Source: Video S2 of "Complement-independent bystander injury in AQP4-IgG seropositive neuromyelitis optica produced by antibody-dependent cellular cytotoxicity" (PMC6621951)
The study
In neuromyelitis optica, autoantibodies (AQP4-IgG) bind the water channel AQP4 on astrocytes. The authors use cell cocultures and mice to study how leukocytes that recognise the bound antibody act on AQP4-expressing cells and on cells lacking AQP4.

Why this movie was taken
To follow events live in a simple model, a coculture of CHO cells expressing human AQP4-M23 (CHO-AQP4, pre-labelled with CellTracker Green) and unlabelled CHO cells without AQP4 (marked "CHO"). Cells were pre-incubated with AQP4-IgG for 30 min and washed; human NK cells (CD16-expressing, no fluorescent label) were then added at 5:1 effector:target. Single panel: phase contrast (grey), CellTracker (green) and ethidium homodimer-1 in the medium (red, enters cells with damaged membranes). 20x objective, one frame every 2 min. Methods give a 30 min baseline before NK addition; the printed clock, read as h:min, runs 00:00 to 03:28. Text and arrows are author overlays; "NK cells present" marks the period after addition. No scale bar.

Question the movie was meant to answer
After NK cells are added, what do they do, and which cells, if any, take up the red dye, when and where?

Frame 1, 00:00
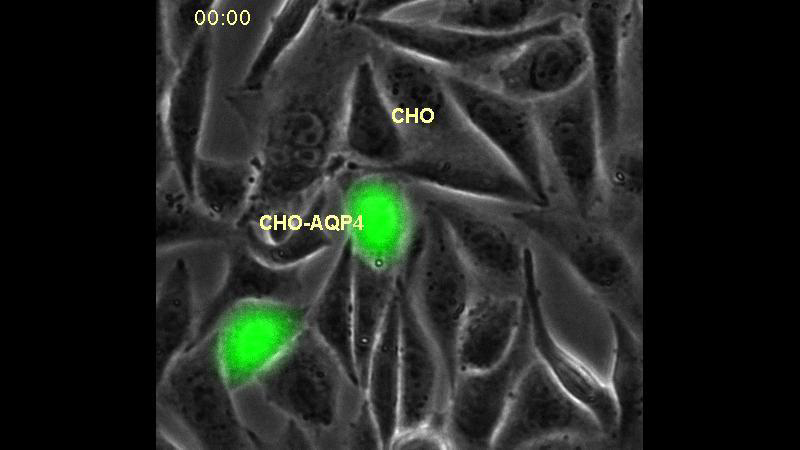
Two CHO-AQP4 cells sit in a nearly confluent layer of CHO cells that lack the channel, so each potential target touches several cells that AQP4-IgG should not recognise. From other work, the M23 isoform assembles into orthogonal arrays in the plasma membrane, which hold bound IgG close together with its Fc ends exposed. NK cells read those Fc ends through CD16; clustering of the receptor drives them to adhere and release perforin and granzymes toward the target. Perforin pores would let ethidium homodimer-1 in to bind nucleic acids. The experiment therefore asks whether killing stays confined to the antibody-coated cell or also reaches AQP4-negative neighbours.

For now the system is at baseline: antibody should already be on the CHO-AQP4 cells, though it is not visible here, and no NK cells are evident. The layer looks healthy, with flat, spread or spindle-shaped cells and clear nuclei and nucleoli in several. Both CHO-AQP4 cells retain CellTracker in their cytoplasm and no cell shows ethidium, so membranes are intact and bound antibody alone has not caused detectable leakage. A rounded, refractile cell at the lower edge also excludes the dye and is possibly in mitosis.

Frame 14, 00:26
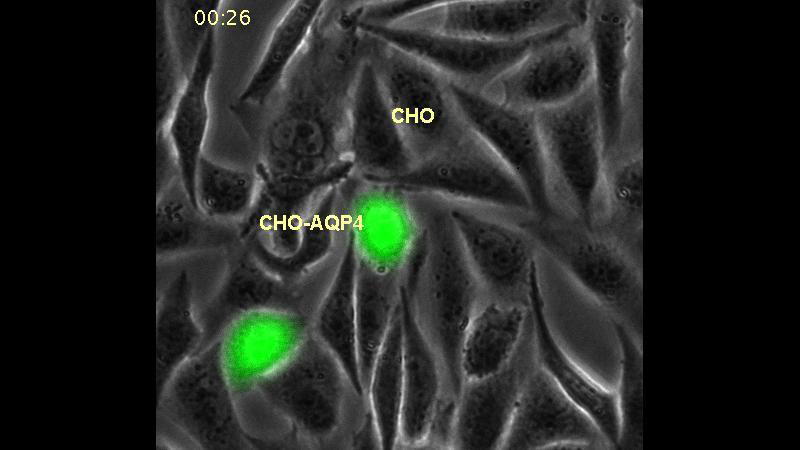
The coculture stays in a live, intact baseline state: after 26 min, both CHO-AQP4 cells still hold CellTracker and no cell, with or without AQP4, has taken up ethidium. This strengthens the earlier point that AQP4-IgG alone does not breach the membrane here. That fits the design, since the antibody needs an effector such as complement or an Fc-receptor-bearing leukocyte to kill, and no NK cells are evident yet.

The CHO cells are still moving. Beside the upper CHO-AQP4 cell, an AQP4-negative neighbour builds dark, folded ridges along its margin, probably actin-driven membrane ruffles. Another, to the right of centre, keeps a scalloped edge and becomes somewhat more compact. Both CHO-AQP4 cells lose labelled area to a similar degree, about 17% in the upper and 14% in the lower, which points to slow bleaching or dye loss common to both rather than injury to one. The rounded cell at the lower edge is no longer clearly visible; it may have flattened or drifted out of view, so mitosis remains unproven.

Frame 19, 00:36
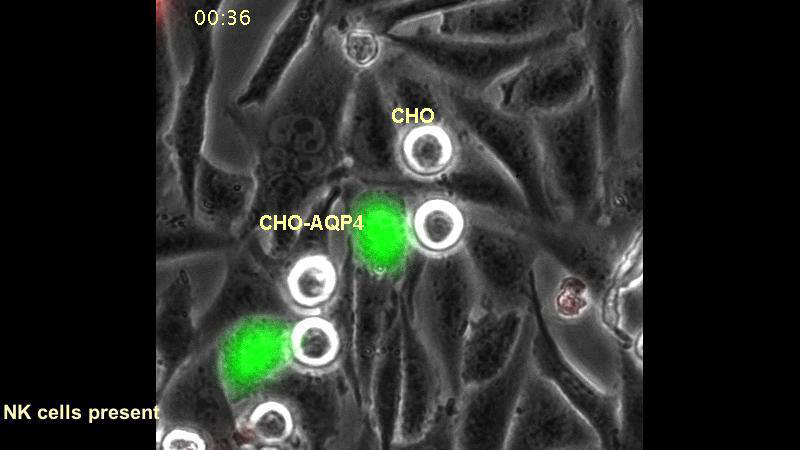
The NK cells have entered the culture and begun to meet antibody-coated targets, but no killing is visible yet. From 00:32 they appear as round, refractile cells settling onto the layer. By 00:34 one touches each CHO-AQP4 cell; the one beside the upper target was probably a short distance away two minutes earlier. Both contacts persist at 00:36. CD16 binding to AQP4-IgG could hold them, but chance landing or drift could also bring them there, and another NK cell stays over AQP4-negative CHO cells. Their still-round shape gives no sign of a spread, polarised synapse.

Both CHO-AQP4 cells retain CellTracker and exclude ethidium, as do their adherent CHO neighbours. The ethidium-positive, shrunken granular body at the right arrived with the NK cells, so it is probably a leukocyte already dead in the suspension. Faint signal near a lower NK cell and at the field's edge cannot be assigned to a damaged CHO cell.

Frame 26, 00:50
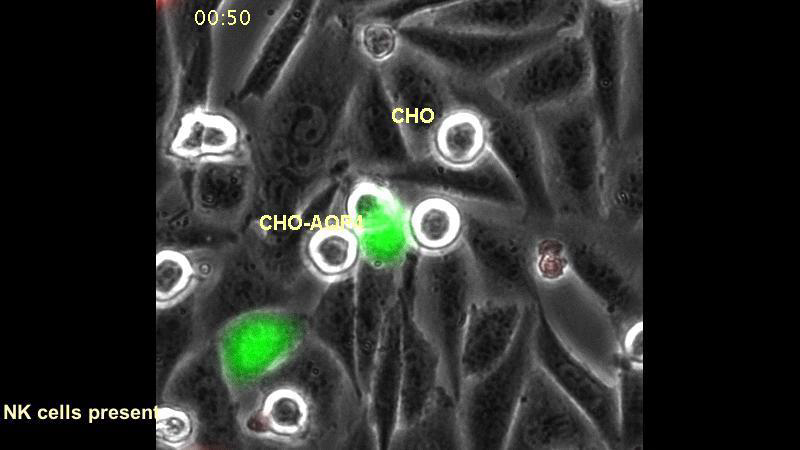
The NK cells are now searching the layer, and several have converged on the upper CHO-AQP4 cell. By 00:42 one has reached its upper edge; it then elongates, flattens and overlaps the target through 00:50, the first close, deformed contact here. Engaged CD16 and integrins could drive this actin-based spreading, but phase contrast cannot show a synapse or granule release.

The NK cell touching the lower target lets go after about 12 min, crosses the gap between 00:46 and 00:48, and meets the upper target by 00:50. With the round cell on the other side, three NK cells now touch it. Another NK cell puts out protrusions and moves off over AQP4-negative CHO cells, so not every NK cell is captured.

Neither CHO-AQP4 cell, nor any adherent CHO neighbour, shows clear ethidium entry. The lower target's survival so far suggests that touching alone is not enough, though death could lag. The upper target's smaller labelled area may partly reflect the overlying NK cell.

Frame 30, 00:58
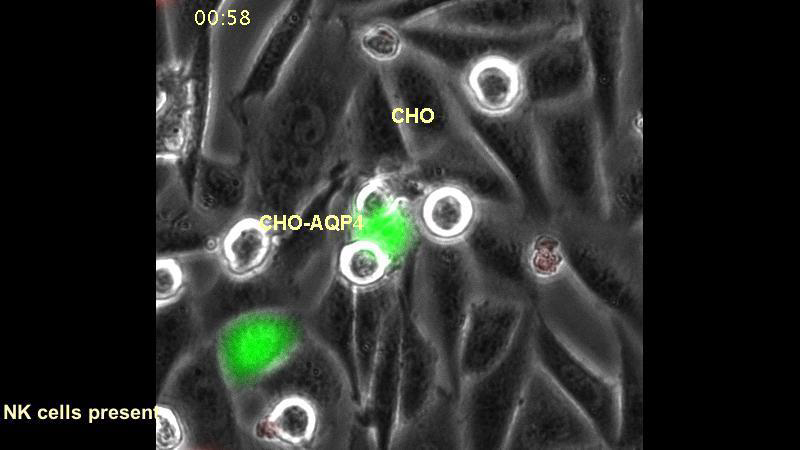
The NK cells are turning casual touch into closer engagement at the upper CHO-AQP4 cell, but they have not visibly breached it. The first NK cell stays on the target's upper edge, where folded, ruffled membrane builds up by 00:56–00:58. This is probably actin-driven, though the ruffles could belong to the NK cell, the target or a neighbour. The NK cell that came from the lower target stretches along the upper target at 00:56, then rounds again partly over it. CD16 binding to clustered Fc could drive both behaviours.

Engagement is reversible and not exclusive to coated cells: the third NK cell presses against the target through 00:54, then separates by 00:56, while another approaches from the left. One over AQP4-negative CHO cells moves on without spreading, but another, at the edge of the field, flattens against unlabelled CHO cells from 00:52–00:54, so spreading alone does not prove that Fc was read.

Both CHO-AQP4 cells keep CellTracker, and no adherent CHO cell shows clear ethidium. Either lytic granules have not been released, or any damage is still too small to admit detectable dye.

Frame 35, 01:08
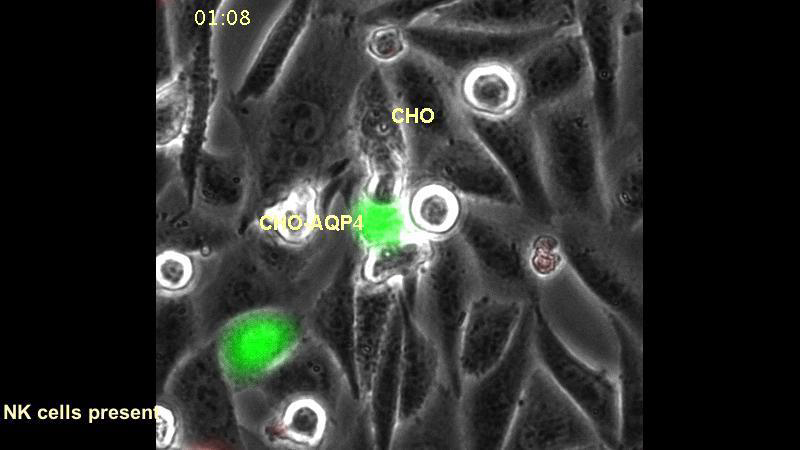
The NK cells now grip the upper CHO-AQP4 cell from several sides, and the target appears to be rounding up. Between 01:02 and 01:06 the NK cell below it changes from round to flat and elongated, with ruffled edges against the target, as expected if CD16 and integrin signalling drive actin spreading. The NK cell above stays wedged in place, and the one that had separated on the right is back in close contact by 01:06. Another on the left extends and flattens toward the group. The target's labelled area becomes compact and its border more refractile, which could reflect early injury, contraction or simply crowding.

The AQP4-negative CHO cells touching these NK cells also change: from 01:04 the one just above turns granular, narrows and gains bright margins, and the one just below fills with dark granules and beads along one edge. This could be an early bystander effect of lytic granule contents, but NK membrane spreading over them or ordinary retraction is also possible.

Neither the target nor these neighbours take up detectable ethidium, and the target keeps CellTracker, so lysis is not shown. The lower CHO-AQP4 cell, without NK contact, is unchanged.

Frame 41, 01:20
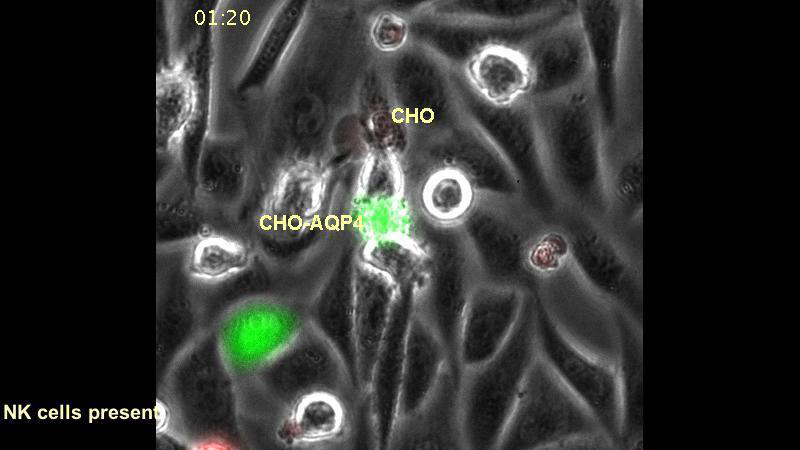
The NK attack has now breached a cell that lacks AQP4: the CHO neighbour above the upper target takes up ethidium while the antibody-coated target still excludes it. The NK cell wedged between them touches both, its far end abutting the neighbour. That neighbour shrinks and grows more granular, pushes out a smooth, translucent bleb by 01:14 that enlarges by 01:16, then shows faint ethidium at 01:18, clearer in body and bleb by 01:20. Swelling before dye entry fits damage by membrane pores, and makes simple retraction an unlikely explanation for its earlier granularity. The pores are probably perforin spilled from an NK cell activated by the target's Fc, but direct NK recognition of the CHO cell is not excluded.

The CHO-AQP4 target is probably stressed too: small knobs stud its margin and its surface turns refractile. Its CellTracker looks patchy mainly because this bright phase texture masks the saturated label, so patchiness is not evidence of leakage. The NK cell on its right detaches by 01:14, while the one below keeps reshaping against it. The lower CHO-AQP4 cell, with no NK cell attached, remains intact. Brightening ethidium at the lower field edge marks another damaged cell, type unknown.

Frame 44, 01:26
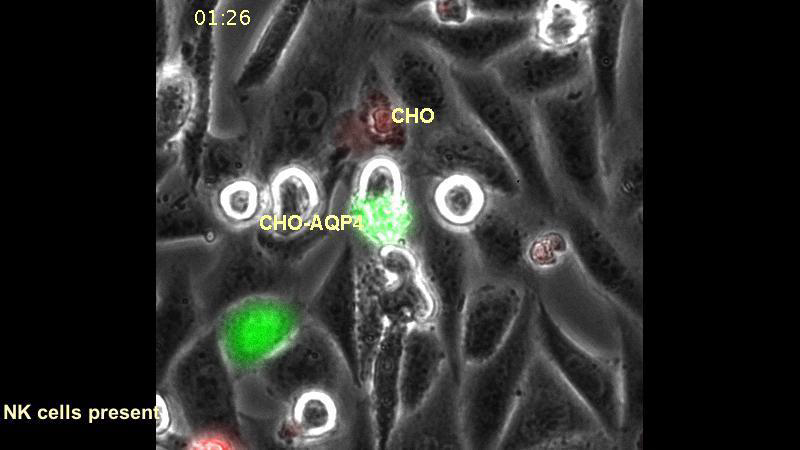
The NK cell above the upper target disengages from the dying AQP4-negative neighbour but keeps its grip on the antibody-coated cell. Its far end tapers through 01:24, then withdraws into a smooth dome by 01:26, leaving a gap. The neighbour's ethidium keeps strengthening, most clearly in the nucleus, so the leak persists without that contact, as expected if the membrane is not resealed.

The NK cell below the target stretches away, and by 01:26 mainly its tip remains near the target while its body lies over AQP4-negative CHO cells. One of these, already granular, becomes coarsely speckled with dark granules or vacuoles and has a beaded margin; the adjacent spindle-shaped cell narrows and gains bright edges. This resembles the first neighbour before dye entry, so it may be early bystander injury, although NK traction or overlap could contribute. Neither has taken up ethidium.

The upper CHO-AQP4 cell stays knobbly and refractile but still excludes ethidium, perhaps because it limits or repairs pore damage better; in other target cells perforin triggers calcium-dependent membrane repair (PMC8984481). The lower, untouched CHO-AQP4 cell is unchanged.

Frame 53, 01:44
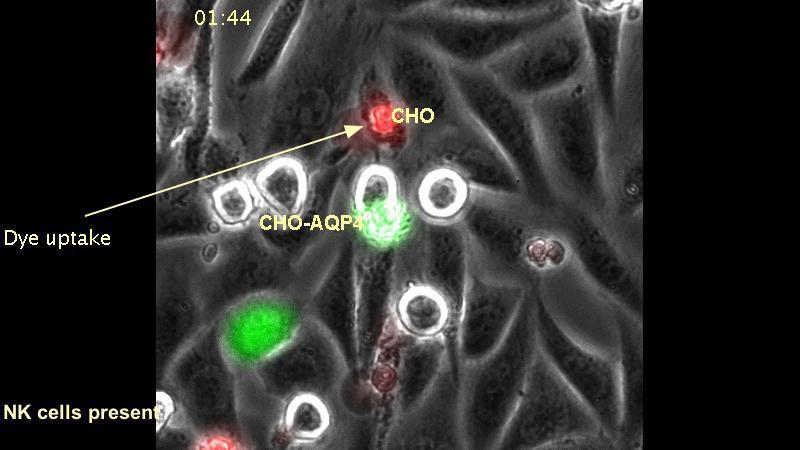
A second AQP4-negative CHO cell has now been breached: the spindle-shaped neighbour below the upper target. It follows the first victim's sequence, narrowing, then forming a rounded nuclear or bleb-like body by 01:28 and a smooth translucent bleb by 01:34. Faint ethidium appears at 01:38, first in the cytoplasm beside the NK cell, reaches the round body by 01:40 and strengthens by 01:44. The repeat supports pore-type bystander injury, with perforin the likely agent.

The NK cell that had touched both this cell and the target releases the target by 01:28, then rounds up beside the dying cell. Fc engagement on the target probably triggered its degranulation. The damage could be delayed from that contact, or the NK cell may have kept secreting after leaving; direct recognition of the CHO cell remains possible. The speckled neighbour beside it keeps its dark granules but excludes dye.

The upper CHO-AQP4 cell, still held by one NK cell, stays knobbly but keeps CellTracker and excludes ethidium. The lower one is unchanged. At the field edge, a third unlabelled cell, near where an NK cell had flattened, rounds by 01:34 and takes up ethidium from 01:36–01:38. It lies well away from both coated cells in view, so its trigger is unknown; a coated cell could lie just outside.

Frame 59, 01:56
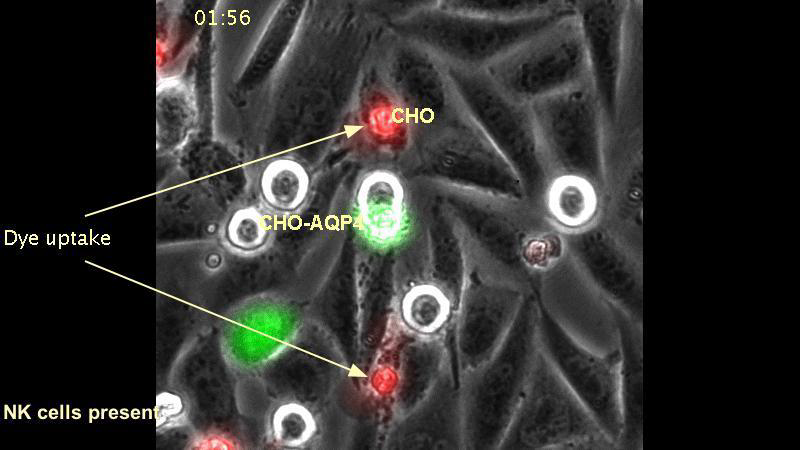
The second AQP4-negative victim goes from leaking to clearly dead, as ethidium reaches and binds its nucleic acids. Its signal climbs steadily, about fivefold between 01:44 and 01:56, and concentrates in the compact round body, which is therefore most likely the condensed nucleus, while the cytoplasm and translucent bleb stay fainter. A gradual rise over more than ten minutes fits a persistent, unrepaired leak, as in the first victim.

The NK cell to the right of the upper target briefly abuts it at 01:46, then leaves and crosses several AQP4-negative CHO cells by 01:54. None of these takes up dye, which argues against indiscriminate killing on touch, though delayed death is possible. The NK cell beside the second victim stays rounded and nearly still.

The upper CHO-AQP4 cell remains knobbly under its attached NK cell, yet keeps CellTracker and excludes ethidium; the lower one is unchanged. The neighbour beneath the upper target still carries dark granules but remains dye-free.

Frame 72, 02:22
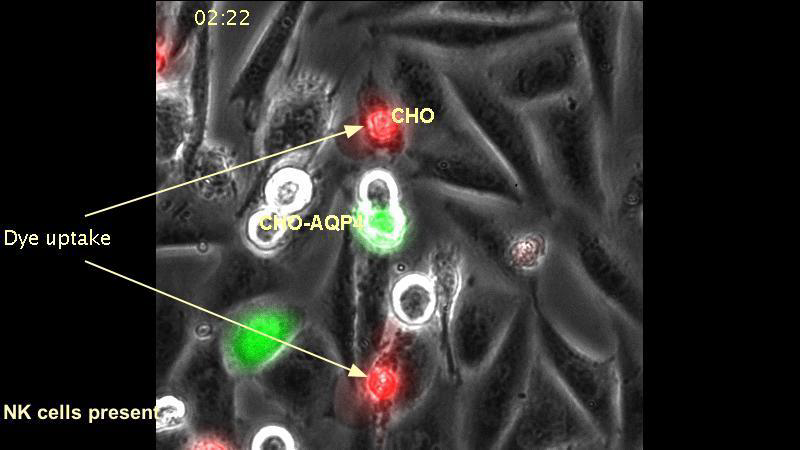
The NK response enters a slower phase: no further cell is breached, but stress-like changes appear in AQP4-negative CHO cells near NK cells. The spindle-shaped CHO cell beside the NK cell above the second victim pulls in its upper end from about 02:08, turning granular and bright-edged by 02:22. Left of the first victim, a broad CHO cell retracts to a beaded margin next to paired NK cells, and a granular neighbour becomes knobbly. This resembles the prelude to earlier deaths, so perforin or granzyme injury is possible, but all three exclude ethidium and ordinary retraction remains possible.

The upper CHO-AQP4 cell, still gripped by its NK cell, becomes more compact, with a brighter, smoother border by 02:18–02:22. Rounding suggests progressing injury or loss of adhesion, yet it keeps CellTracker and excludes dye. The untouched lower one remains intact. Both victims stay ethidium-positive, including faintly in their blebs, consistent with lasting membrane failure. The roaming NK cell leaves the field without visibly killing.

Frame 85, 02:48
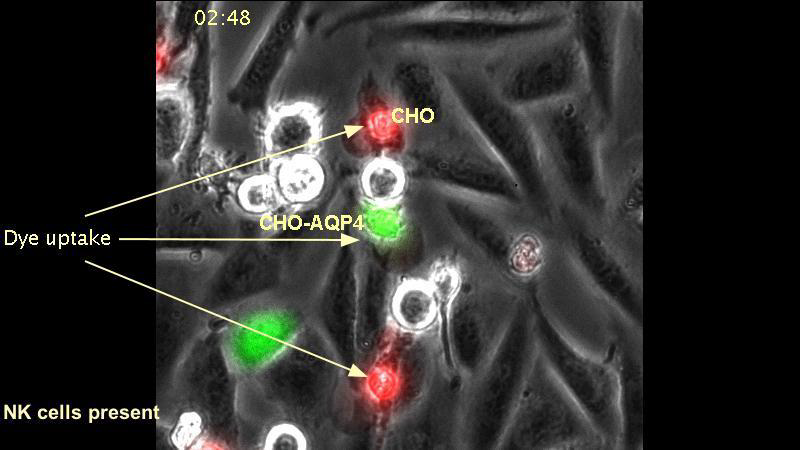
The antibody-coated upper CHO-AQP4 cell finally loses its membrane barrier, almost 90 min after its first AQP4-negative neighbour began to leak. Its NK cell draws back from overlapping the target by 02:36, rounding up but still abutting it. Between 02:40 and 02:44 the target abruptly inflates a smooth bleb carrying some CellTracker, which then drains from it. Ethidium enters at almost the same moment: it starts to rise in the body at 02:44, is clear in body and bleb by 02:46, and by 02:48 is stronger in the body. Cytosol probably pushed into the bleb and leaked out as dye came in. Both bystanders also blebbed shortly before dye entry, so a shared pore-type lysis is likely, with the target resisting longer, perhaps through membrane repair. The sequence alone does not identify perforin, since cells blebbed before dye entry in the study's complement coculture too.

The broad AQP4-negative CHO cell beside the paired NK cells rounds up on retraction fibres, and the spindle-shaped one balls up its upper end. Both exclude ethidium; injury is plausible, though the first could be entering mitosis. The speckled neighbour beneath the target loses most of its dark granules without leaking, so its change looks reversible. The lower CHO-AQP4 cell, without NK contact, stays intact.

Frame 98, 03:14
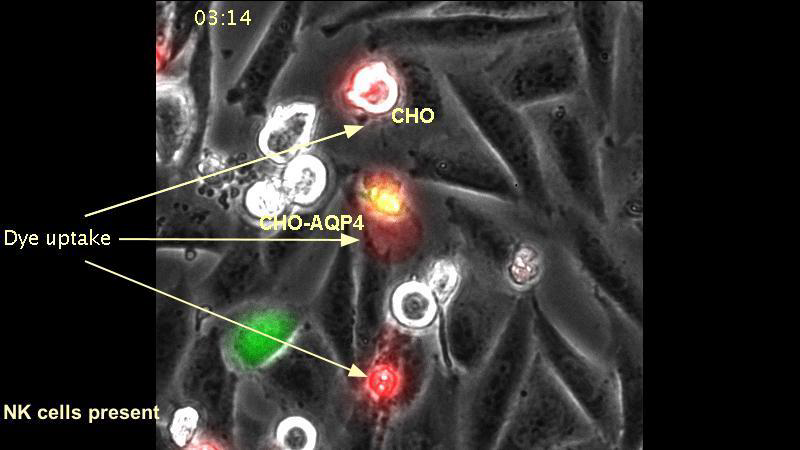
The antibody-coated target is now unmistakably dead, and its NK cell lets go once the barrier has failed. Ethidium in the target's body climbs steeply to about 02:52 and again to about 03:06 while CellTracker drops sharply after 02:50, so dye is entering while label probably leaks out; part of the label stays, perhaps bound to cell protein. The bleb gains ethidium too but stays fainter and smooth, consistent with little nucleic acid inside.

The NK cell stretches toward the first AQP4-negative victim at 02:52, leaves the target by 02:56 and rounds over that corpse by 03:00–03:02. The corpse's ethidium shifts with it by most of an NK-cell diameter, so the NK cell probably tugs the loosened remains. Ethidium within its outline most likely comes from the overlapped corpse, though NK damage cannot be excluded.

The broad CHO cell beside the paired NK cells becomes angular rather than dividing, weakening the mitosis alternative; its granular neighbour breaks into dark vesicle-like bodies. Both, and the balled-up spindle cell, exclude ethidium. The lower CHO-AQP4 cell, still without NK contact, survives.

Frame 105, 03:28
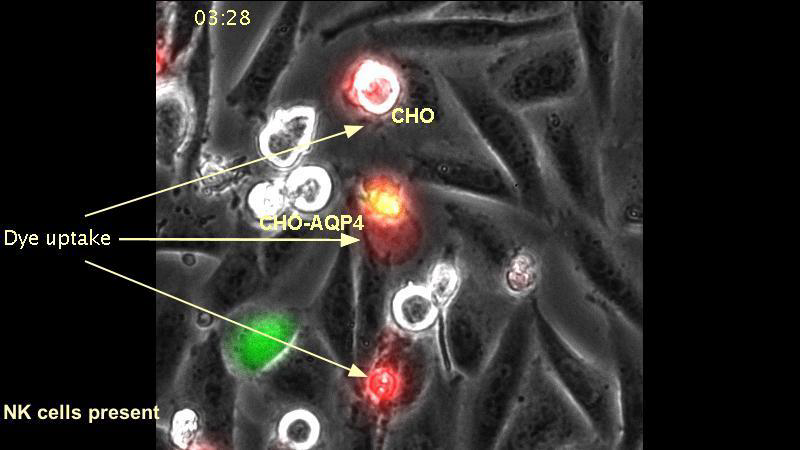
The killing has run its course around the antibody-coated target, and the last 14 min bring no new membrane failure. The upper CHO-AQP4 cell is close to a plateau: its body changes little, keeping strong ethidium and a remnant of CellTracker, while the bleb stays fainter. The retained label is therefore probably bound inside the dead cell. The two AQP4-negative victims remain ethidium-positive. The NK cell over the first corpse stays rounded, without a clear rise in dye that would mark its own death.

The granular CHO neighbour loses many of its dark vesicle-like bodies, leaving a smaller knot without clear ethidium. Granzyme-driven apoptosis into sealed fragments is possible, but its nucleus cannot be followed. The angular CHO cell and balled-up spindle cell still exclude dye, so their fate is open.

The lower CHO-AQP4 cell remains intact, so antibody without sustained NK contact did not kill here. Both AQP4-negative victims leaked before the target they adjoined, which supports bystander killing by NK cells engaged there. This movie alone, lacking an antibody-free control, cannot prove that Fc binding triggered it or that perforin caused it.

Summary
AQP4-IgG bound to CHO-AQP4 cells offers Fc ends that NK cells can read through CD16. Known consequences include adhesion and release of perforin and granzymes, none of which is labelled here. During baseline no cell leaked. NK cells appeared from 00:32, touched both CHO-AQP4 cells by 00:34, and three gathered on the upper one by 00:50, where some flattened and ruffled. An AQP4-negative neighbour touching one of these NK cells became granular from 01:04, blebbed at 01:14 and admitted ethidium at 01:18. A second, below the target, blebbed by 01:34 and leaked from 01:38. The target turned knobbly and compact but held its barrier until a bleb burst out at 02:40–02:44. Ethidium entered body and bleb almost together, at 02:44–02:48, and CellTracker fell sharply after 02:50. Its NK cell left by 02:56. The lower CHO-AQP4 cell, touched only briefly, survived to 03:28.

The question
NK cells crawled, gathered on one antibody-coated cell and engaged it closely. Two AQP4-negative neighbours took up ethidium first, at about 01:18 and 01:38, and the coated target followed at about 02:46 (frames 01:26, 02:22 and 03:28). Most other CHO cells, including several crossed by NK cells, excluded dye, as did the lower CHO-AQP4 cell. At the field edge, a third unlabelled cell, near where an NK cell had flattened, leaked from 01:36–01:38 away from both visible coated cells; whether another coated cell lay outside the field is unknown. The movie answers who, when and where clearly for the central cluster. It answers why only partly: location and order fit bystander killing by NK cells engaged on the target, but without antibody-free or perforin-blocked controls, Fc dependence and mechanism remain unproven, and only one target was killed.

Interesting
1. The coated target outlasted both bystanders by about 70–90 min despite nearly continuous NK contact. It may repair membrane better, or granule contents may have leaked sideways. In the paper's complement movie, which has no NK cells, an AQP4-negative cell also leaked first, about 18 min before any coated cell, and cells blebbed before dye entry too. Neither the order nor the blebbing is therefore specific to NK granules. The order is certain, the cause a guess. Live perforin-pore calcium imaging, with membrane repair blocked, would test this.

2. The lower CHO-AQP4 cell survived about 12 min of NK contact, and that NK cell then joined the upper cluster. Low antibody density, a failed synapse or chance could explain it; one cell gives low confidence. Fluorescent AQP4-IgG with an NK calcium or CD107a reporter would link bound antibody to activation.

3. Several AQP4-negative cells near NK cells retracted, balled up or broke into vesicle-like bodies without clear ethidium entry (02:08–03:28), while the neighbour beneath the target turned granular at 01:04–01:10 and had largely lost its granules by about 02:50. Sublytic injury may thus be reversible in some cells and end in granzyme-driven apoptosis, missed by this dye, in others. The shape changes are clear, apoptosis only possible. Caspase-3 reporters, annexin V and longer imaging, with NK cells but no antibody as control, would tell.

